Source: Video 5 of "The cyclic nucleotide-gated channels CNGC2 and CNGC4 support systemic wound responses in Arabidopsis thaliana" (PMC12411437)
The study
The authors wound one leaf or the main root of Arabidopsis plants lacking individual CNGC ion channels, and test whether calcium signals and defence-gene expression in the rest of the plant differ from wild type.

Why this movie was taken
It is the leaf-wounding recording for the cngc20 mutant, one of a set comparing wild type and several mutants. The plant, about 2 weeks old and grown on gel medium, expresses the calcium sensor GCaMP3 throughout (green, brighter when calcium rises; colour bar from low to high calcium). One leaf is crushed with tweezers during the recording; which leaf, and the exact moment, are not marked in the frames supplied. Single panel, whole-plant view on a fluorescence zoom microscope, one image every 2 s, 130 frames; printed clock 00:00 to 04:18 (min:s). Scale bar 1000 µm. The plant can shift when handled.

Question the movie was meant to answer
In a plant lacking CNGC20, does calcium change after one leaf is wounded, and if so where and when?

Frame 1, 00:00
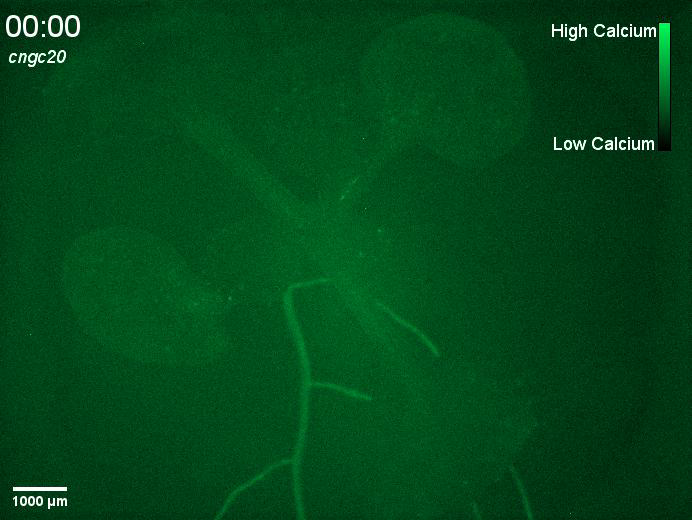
This Arabidopsis seedling is at rest, with no wound signal visible. Two rounded leaf blades are only slightly brighter than the background, fainter leaves and petioles join them at the shoot centre, and thin branched roots run away beneath. Cells normally hold cytosolic calcium near 100 nM, far below the levels in the cell wall and vacuole, so opening channels can raise it within seconds, and GCaMP3 brightens when it binds that calcium. The roots outshine the leaves, but this single-wavelength sensor also follows expression level and tissue optics, so the difference need not mean more calcium in the roots; each organ is best compared with itself over time.

In wild-type Arabidopsis, other work shows that crushed cells release glutamate, that glutamate receptor-like channels (GLR3.3 and GLR3.6) open, and that calcium rises travel through the veins to connected leaves within a minute or two, helping to switch on jasmonate defences. CNGCs are also calcium-permeable channels, and the related CNGC19 shapes the calcium response to wounding and herbivory. The experiment asks whether the signal still starts, and still crosses the shoot centre into other organs, without CNGC20. The even, dim leaves, with no bright veins or crushed patch, give the baseline.

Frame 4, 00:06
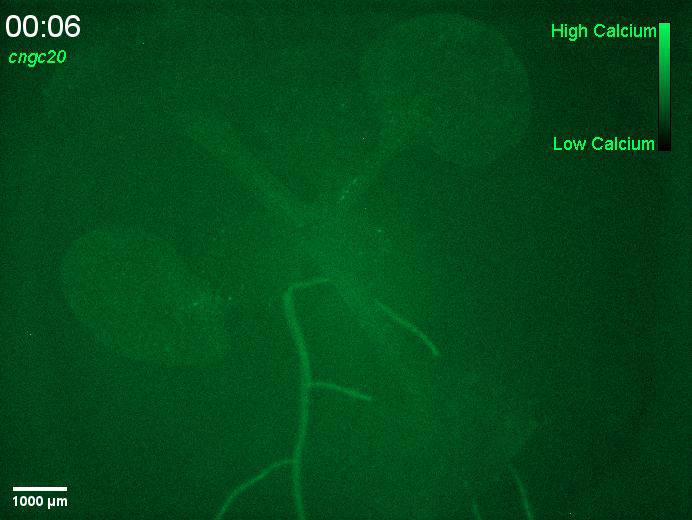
The seedling is still at its resting calcium level six seconds in. No blade, vein, petiole or root brightens beyond the flicker between neighbouring frames, and no blade looks crushed. The small bright points near the leaf bases stay in place, so they are not a spreading signal, and what they are is unclear from these frames.

In wild-type Arabidopsis, other work shows GCaMP3 brightening at a crush site within about two seconds, so a wound already made here would probably show unless the mutant's local response were lost or delayed. The simpler reading is that the leaf has not yet been wounded. The silence therefore says nothing yet about CNGC20. It does show that resting calcium is steady in this plant without the channel, at this resolution, which gives a stable reference for judging any later rise. The blades also hold their position, so nothing has touched the shoot yet.

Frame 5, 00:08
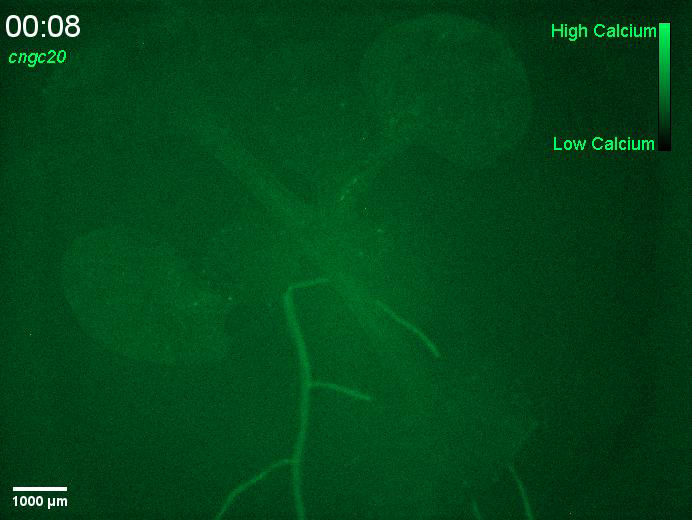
The plant is still undisturbed and at rest. Blades, petioles and roots keep the same position and sharpness as two seconds earlier, so nothing has gripped or pushed the shoot. The whole field, bare gel included, becomes slightly dimmer at this moment; a change shared by tissue and empty gel comes from the recording and is not a fall in calcium.

The scattered points near the shoot centre and along the petioles are the same ones as before and do not form a front. In other work, a gentle touch to an Arabidopsis leaf tip can raise calcium that spreads toward the petiole (PMC10511701), so even light contact might have shown itself here. No such rise appears. These seconds therefore extend the unstimulated baseline of the mutant and do not yet test what CNGC20 contributes.

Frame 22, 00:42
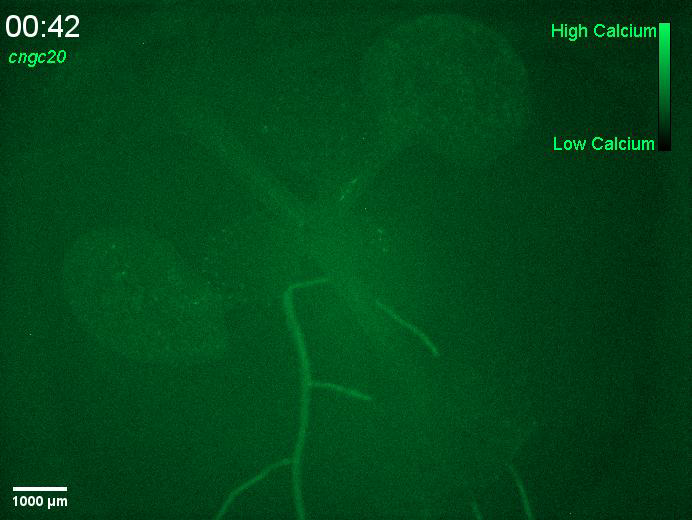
The plant has stayed at rest for the whole 42 seconds, with no spreading calcium signal. The shoot centre and roots hold their resting GCaMP3 level, the blade beside the main root is unchanged overall, and no front moves along a petiole or vein.

Small points do change in the rounded blades. Many stay in the same place throughout, while several in the blade beside the main root brighten over ten to twenty seconds and then stay bright. The other rounded blade gains about a tenth in overall brightness over the same period. These could be slow calcium rises in scattered single cells, which would fit localised, uncoordinated channel activity, but a small focus drift could do the same. The streak in one petiole and the spots beside the shoot centre persist in place, so they are not travelling signals.

A crush in wild type gives an obvious local rise within seconds, so most likely no visible leaf has been wounded yet; a wound in a faint, out-of-focus leaf remains possible. CNGC20's role is still untested.

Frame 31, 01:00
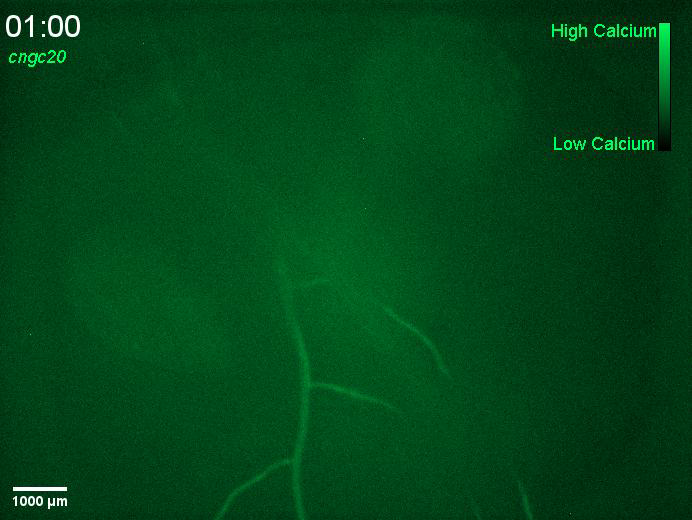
The shoot has just been strongly displaced, probably because tweezers have gripped or pressed a leaf, but no calcium wave is visible yet. The plant is still in place and near resting calcium at 00:58, so the disturbance starts within the two seconds before this frame. Both rounded blades and the petioles lose sharpness, and the upper main root moves, while the lower main root stays anchored in the gel. More of the lateral roots comes into view as the leaves lying over them lift.

Faint thin lines appear where the thick petiole's distant leaf should lie. They could be that leaf pushed into focus or the tool itself, and either would make that leaf the best candidate for the wounded one, though no crushed tissue is clear. The lines are too dim and too tied to the movement to count as a calcium rise.

The broader haze at the shoot centre and the lost points in the blades fit defocus, not calcium changes. If this is the crush, the long quiet period before it was baseline, and the test of signalling without CNGC20 starts here.

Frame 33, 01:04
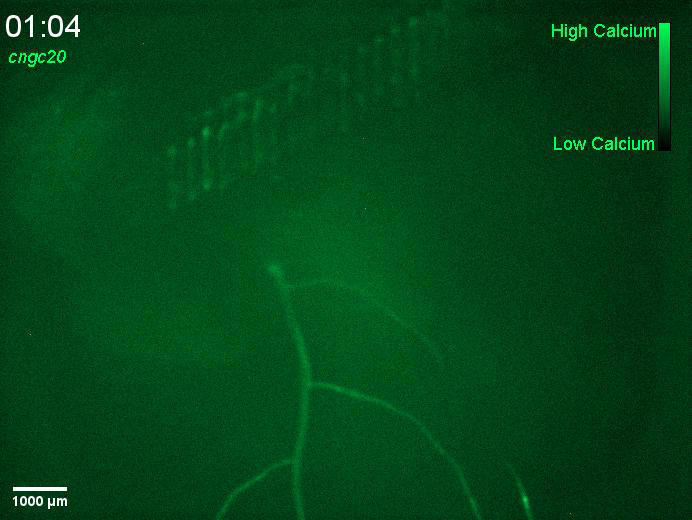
The shoot is now being handled with the tweezers, and this is most likely the crush, though calcium has not visibly spread from it. The evenly spaced bars beyond the shoot centre are too regular for veins or cells and fit the ridged jaws of the tool.

At 01:02 both rounded blades and their petioles come back into focus, still near rest, while a brighter tapered structure appears where the distant leaf should lie. It could be that leaf, bent or already responding, or the tool itself. By 01:04 the shoot is displaced again and its leaves blur, so a local calcium rise could be hidden.

The newly visible lengths of lateral root and bright top of the main root probably reflect leaves moving off them. One separate root below has a real change: a spot on it brightens severalfold at 01:02 and holds at 01:04. It lies several millimetres from the handled leaf and lights up too early for a signal through the plant, so it is more likely a local calcium rise where a shifting leaf or the tool touched or pulled the root.

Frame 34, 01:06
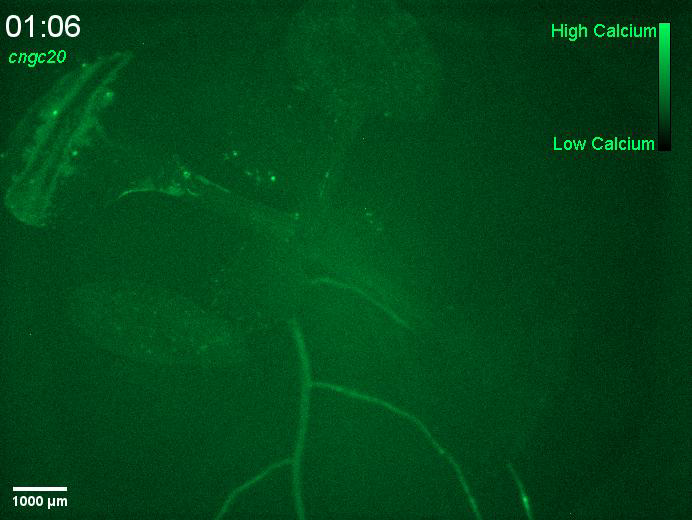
The seedling has now been wounded: the leaf at the end of the long petiole is pressed and folded into parallel ridges, with bright points along its edges, and the tweezers are gone. The crush therefore fell between 00:58 and 01:06, most likely in the last few seconds. The ridges are probably folds or the imprint of the grooved jaws.

The damaged tissue shows more GCaMP3 signal than the intact rounded blades, as does the frayed strand at the near end of the petiole. Broken cells probably let calcium flood in from the wall and vacuole, which would not need CNGC20. Folded, refocused or autofluorescent tissue could also look bright, so this is only a likely local rise.

The faint gap between blade and petiole could be damaged or out-of-focus tissue, so whether the two are still connected is open. No front yet runs down the petiole. Both rounded blades lie in new positions, one tilted and the other moved by more than a millimetre, but stay near resting calcium.

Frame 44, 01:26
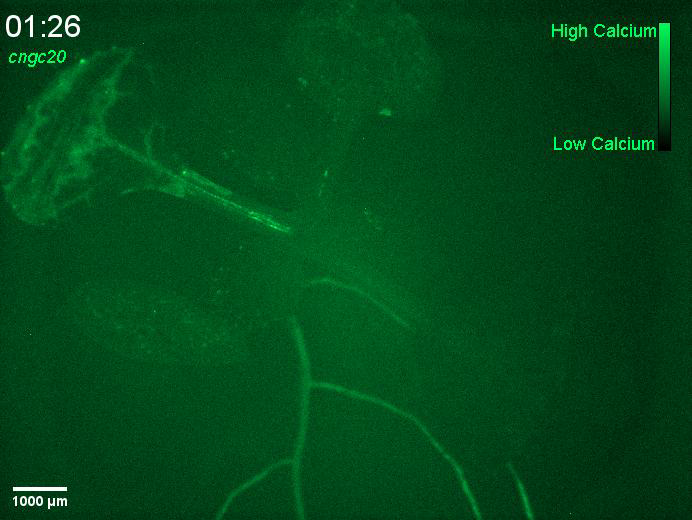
Without CNGC20, the crushed leaf still launches a calcium signal that travels down its petiole toward the shoot centre. A faint strand joins blade and petiole by 01:10 and strengthens by 01:16, so the vascular link survived the crush; lines then light up along the petiole, reach its shoot end by about 01:22 and brighten further by 01:26. Over the last millimetre or so of petiole the front moves at about 0.15 mm/s, within the 0.1 to 0.5 mm/s reported for vascular calcium waves in wounded Arabidopsis (PMC9586480). The petiole lies still and is dim until the front arrives, so focus does not explain the spread.

Glutamate or pressure changes from damaged cells probably open GLRs or other channels along the veins. The bright length stops abruptly at the shoot centre, either because the wave has paused or because tissue there is out of focus, and neither rounded blade shows a clear rise.

The separate root runs its own, much slower event: its bright spot dims at the centre while the rise creeps along the root in both directions. The far part of a nearby lateral root also brightens until about 01:20. These look like local responses to being touched or pulled, because no front links them to the shoot.

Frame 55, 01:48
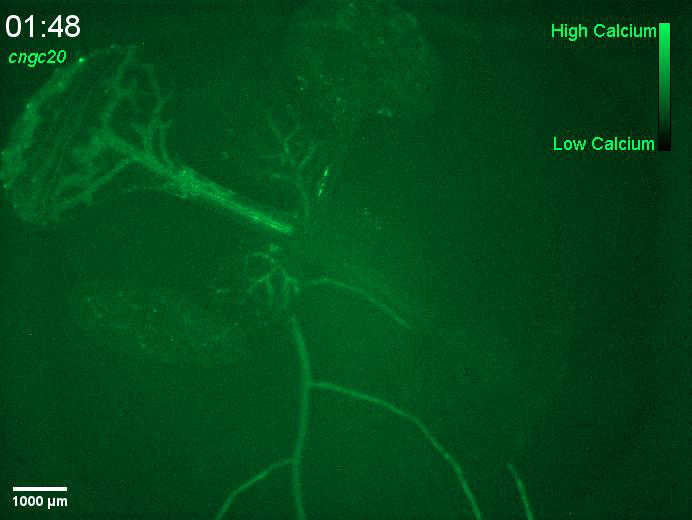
Without CNGC20, the wound signal now crosses the shoot centre and enters unwounded leaves. Branched vein networks begin to light up faintly around 01:38 in two young leaves flanking the petiole base, one just above the main root and one on the opposite side. By 01:48 both are distinct and more finely branched, about 35 to 45 s after the likely crush. Neighbouring tissue stays still, so calcium rises explain this better than refocusing. The gap of about 15 s since the signal reached the petiole's shoot end probably reflects passage through blurred tissue, or a slow relay there.

In the wounded leaf, more side veins brighten, and the petiole glows across its width rather than in threads, suggesting that calcium is rising in cells around the veins. Neither rounded blade shows a vein pattern, though a streak in the petiole of one brightens. The main root stays steady, while the rise on the separate root keeps creeping along it and a short stretch of a lower lateral root starts to brighten.

Leaves may respond according to their vascular connections, as in wild type. CNGC20 is therefore not essential for leaf-to-leaf transmission here; whether its loss slows or weakens it needs the wild-type comparison.

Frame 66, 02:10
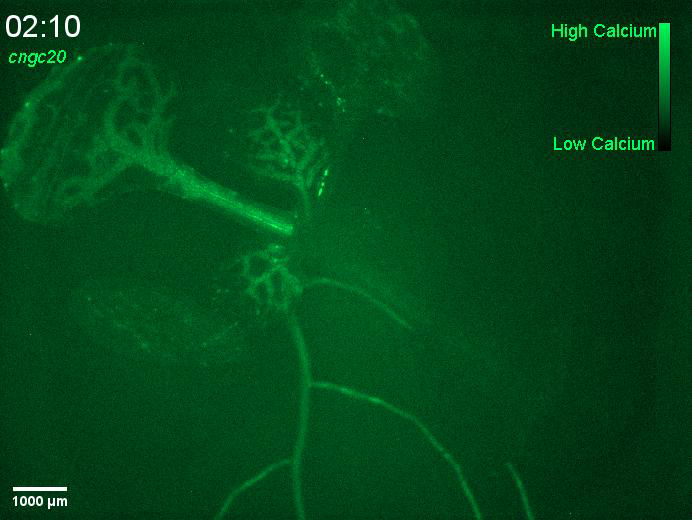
Without CNGC20, the calcium signal goes on filling the two young leaves, now moving from main veins into finer ones. In the leaf across the shoot centre from the main root, the midrib and a few branches lit by 01:48 gain side veins by 02:00 and a dense network by 02:10. The smaller leaf above the root brightens along closed vein loops and peaks at about 02:04. Near the first leaf's tip the filling advances at roughly 25 µm/s, far slower than the petiole wave, perhaps because the trigger weakens or is relayed cell by cell in small veins. Tissue between the veins has only begun to brighten.

In the wounded leaf, the veins look broader and less sharp. The petiole's shoot end, which had levelled off, brightens again across its width, a second and broader rise over a minute after the crush. Calcium is probably rising in cells around the veins, through local relay or diffusing glutamate.

The rounded blade beyond the first young leaf now shows branching lines and more spots along its near edge, a weak late response. The other rounded blade shows only a few brighter points near its stalk. The main root is steady, but one lateral root starts to brighten in short stretches within about 1.5 mm of it.

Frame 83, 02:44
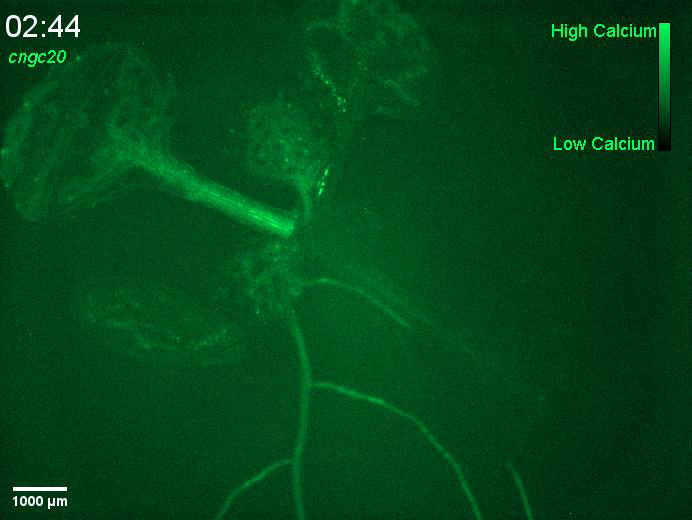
Without CNGC20, calcium in the young leaf across from the root is now spreading out of the veins into the tissue between them, while the veins themselves dim. Its sharp network of 02:10 broadens from about 02:16, and by 02:44 the tissue between the veins has nearly doubled its rise and the leaf glows almost evenly. The smaller leaf above the root mainly loses vein signal, with little gain between the veins. Vein cells are probably pumping calcium back into the vacuole and wall. In wild type, other work describes a slow second wave leaving the veins of unwounded leaves and explains it by amino acids diffusing through the cell walls (PMC9586480), which could apply here.

The wounded blade's veins also fade, yet its petiole near the shoot goes on brightening and is close to its maximum about 100 s after the crush, so the organs recover on different schedules.

The rounded blade beyond that young leaf now shows clear patchy lines that fix the case for a late, weaker response. The other rounded blade gains a faint curved line along its side nearer the root. The lateral root's bright stretches strengthen and stay in place; no wave runs along the main root.

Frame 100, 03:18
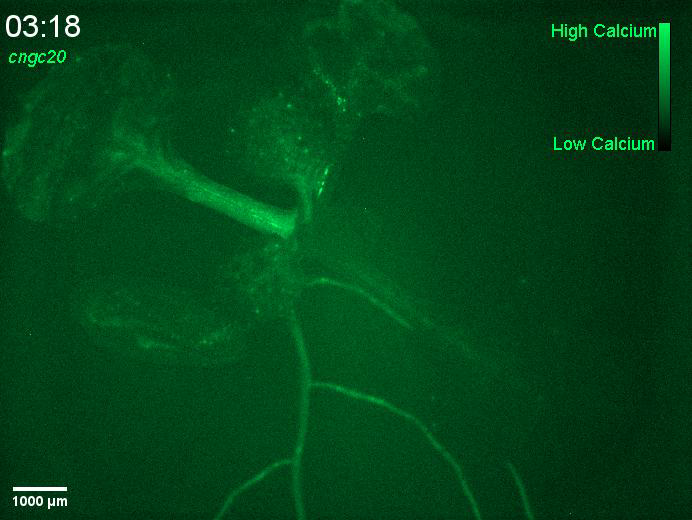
Without CNGC20, this plant is now clearing calcium from several tissues that have responded, while others are still at their height. The wounded blade and the blade end of its petiole dim gradually, but the petiole's shoot end is at its broad maximum more than two minutes after the crush, although its inner threads have begun to dim. Recovery therefore does not simply follow the order in which the wave arrived: the young leaves beyond this petiole are already falling. Pumps and exchangers are probably outpacing the remaining influx, which may last longest near the shoot.

The smaller young leaf above the root, which peaked first, has lost about two fifths of its rise and its vein loops have blurred. The leaf across from the root, which peaked later, has lost only about a fifth.

In the rounded blade nearer the root, the faint line has become brighter elongated patches along the same side, supporting a weak late response. A blurred band beside the upper lateral root also becomes slightly clearer farther from the shoot, perhaps an out-of-focus petiole carrying the signal outward. The other rounded blade keeps its patchy lines. Short stretches of lateral root stay bright, and one short stretch of the main root, near a lower branch, has begun to brighten, but no front travels along the roots.

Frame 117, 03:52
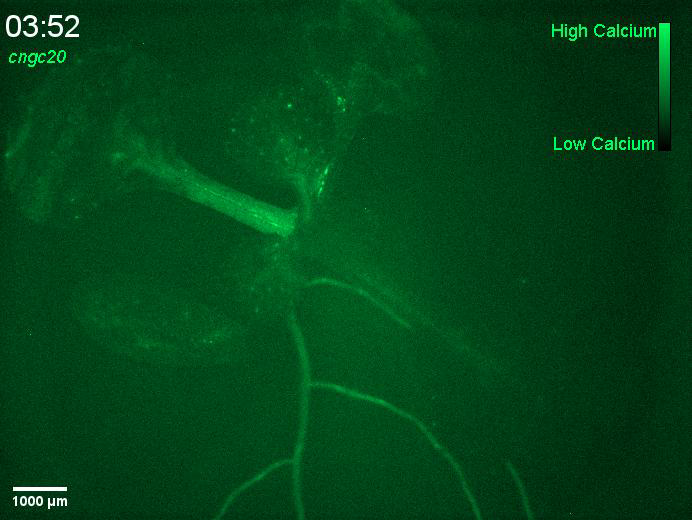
Calcium is now falling in the late-responding leaves as well as the early ones, so the response without CNGC20 is transient across most of the shoot. In the rounded blade nearer the root, the elongated patches of 03:18 shrink into scattered points over a faint, even glow. The other rounded blade's patchy lines weaken and become hazier. This second blade lies nearly still, so its rise and fall support a weak late calcium response; the first has been tilting slowly since the crush, which could add to its change. Both young leaves dim further, to about half of their peak rise.

The wounded blade and blade end of the petiole also keep fading, while the petiole's shoot end holds its plateau nearly three minutes after the crush, with a thin thread along its length. It was dim in this same position before the wave arrived, so handling or better focus is not the main reason for its brightness. Prolonged influx or slow calcium removal near the veins could explain it. The blurred band beside the lateral root persists. The lateral root's bright stretches also persist, the separate root has nearly returned to rest, and no wave runs along the main root.

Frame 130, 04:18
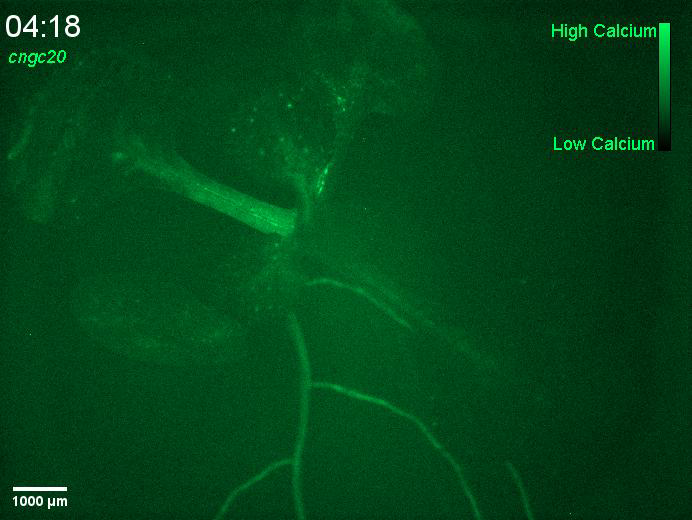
Calcium keeps falling toward rest across the shoot of this CNGC20-lacking plant, with no new wave in the last 26 seconds. Recovery is incomplete: both young leaves still hold about two fifths of their peak rise, and the leaf across from the root keeps its fixed points and a brighter base. In the rounded blade nearer the root, the late patches fade into a faint, even haze. Pumps and exchangers are probably still removing calcium after most influx has stopped.

The petiole's shoot end now dims slightly too, but stays the brightest shoot tissue more than three minutes after the crush, which points to slow recovery there. The blurred band beside the lateral root persists, as do the lateral root's bright stretches, and the separate root that lit up during handling is back at its starting level. No wave has run along the main root.

In this plant, then, wounding is followed by a vein-guided signal that reaches unwounded leaves within about a minute, spreads between their veins and fades. CNGC20 is not essential for that; any effect on speed, size or recovery needs wild type and replicates.

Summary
Cells of this *cngc20* seedling keep cytosolic calcium low, so channel opening can raise it within seconds, and GCaMP3 reports the rise. The plant stayed in place and near rest until 00:58. Handling and the crush then fell between 00:58 and 01:06, leaving the long-petioled leaf folded into ridges. Its damaged tissue brightened, probably as calcium flooded into broken cells, and a signal followed the petiole's vascular threads at about 0.15 mm/s, reaching the shoot centre by about 01:22. Two unwounded young leaves lit up along their veins from about 01:38 and filled finer veins by 02:10. One of them then glowed between the veins by 02:44 as its veins dimmed; the other mainly lost vein signal. Glutamate or pressure changes acting on GLR channels probably carry the signal, as other work shows in wild type (PMC9586480), but this movie does not identify the carrier. Both rounded blades showed weak, patchy, later responses. Most of the shoot was fading by 03:52, and at 04:18 the young leaves still held about two fifths of their rise, while the wounded leaf's petiole stayed bright. No wave ran along the main root, but a separate root lit up at a spot during handling and the rise crept along it both ways, and short stretches of lateral root brightened slowly.

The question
Yes: without CNGC20, calcium still rises after wounding, both locally and in unwounded leaves. The movie answers where and when fairly clearly for this plant. It shows the wounded leaf and petiole (01:06 to 01:26), two young leaves (01:38 to 02:44), weak responses in both rounded blades (about 02:10 to 03:18), and decline by 04:18. The 00:00 and 00:42 frames give the baseline. The local onset is less certain, because handling moved and refocused the leaf and the exact crush time is hidden. In the same paper's wild-type leaf-wounding movie, one plant also lights up young-leaf veins roughly 35 s after its crush, so no large delay is evident here. Whether CNGC20 affects speed, size or recovery still needs replicates and measured traces, and the related CNGC19, which can interact with CNGC20 (PMC7830781), might compensate.

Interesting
1. Calcium in one young leaf moves from main veins to fine veins to the tissue between, while the veins dim (01:48 to 02:44). A vein-borne trigger may diffuse or be relayed into mesophyll cells. I am fairly sure of the order, less of the cause. Vein- and mesophyll-specific sensors, with and without GLR3.3 and GLR3.6, would test it.

2. Leaves respond unequally: the young leaves strongly, the rounded blades late and weakly. Vascular connections or leaf age could decide this; in the wild-type movie, too, some leaves respond and others stay dark. I am fairly sure of the difference, but focus and sensor expression could contribute. Wounding leaves of known position, mapping their vascular links and using a ratiometric sensor would separate these.

3. The wounded leaf's petiole responds twice near the shoot: narrow threads peak at about 01:35, then a broader, stronger rise builds until about 03:00 and lasts past 04:18 while the blade fades. Influx may persist there, or removal may be slow. Focus is an unlikely cause, because the petiole was dim in the same position before the wave came. The wild-type movie shows a similarly long-lasting bright petiole, so CNGC20 loss is not needed for it. Ratiometric traces from several plants of both genotypes would show whether its size or duration differs.

4. The separate root's rise starts during handling and creeps outward in both directions at several micrometres per second, slowing as it goes. Other work reports local waves of 7.5 to 11.8 µm/s, also slowing, after wounding or touching leaf tissue (PMC9586480), so this is probably a touch response. Touching single roots without harming a leaf would test it.

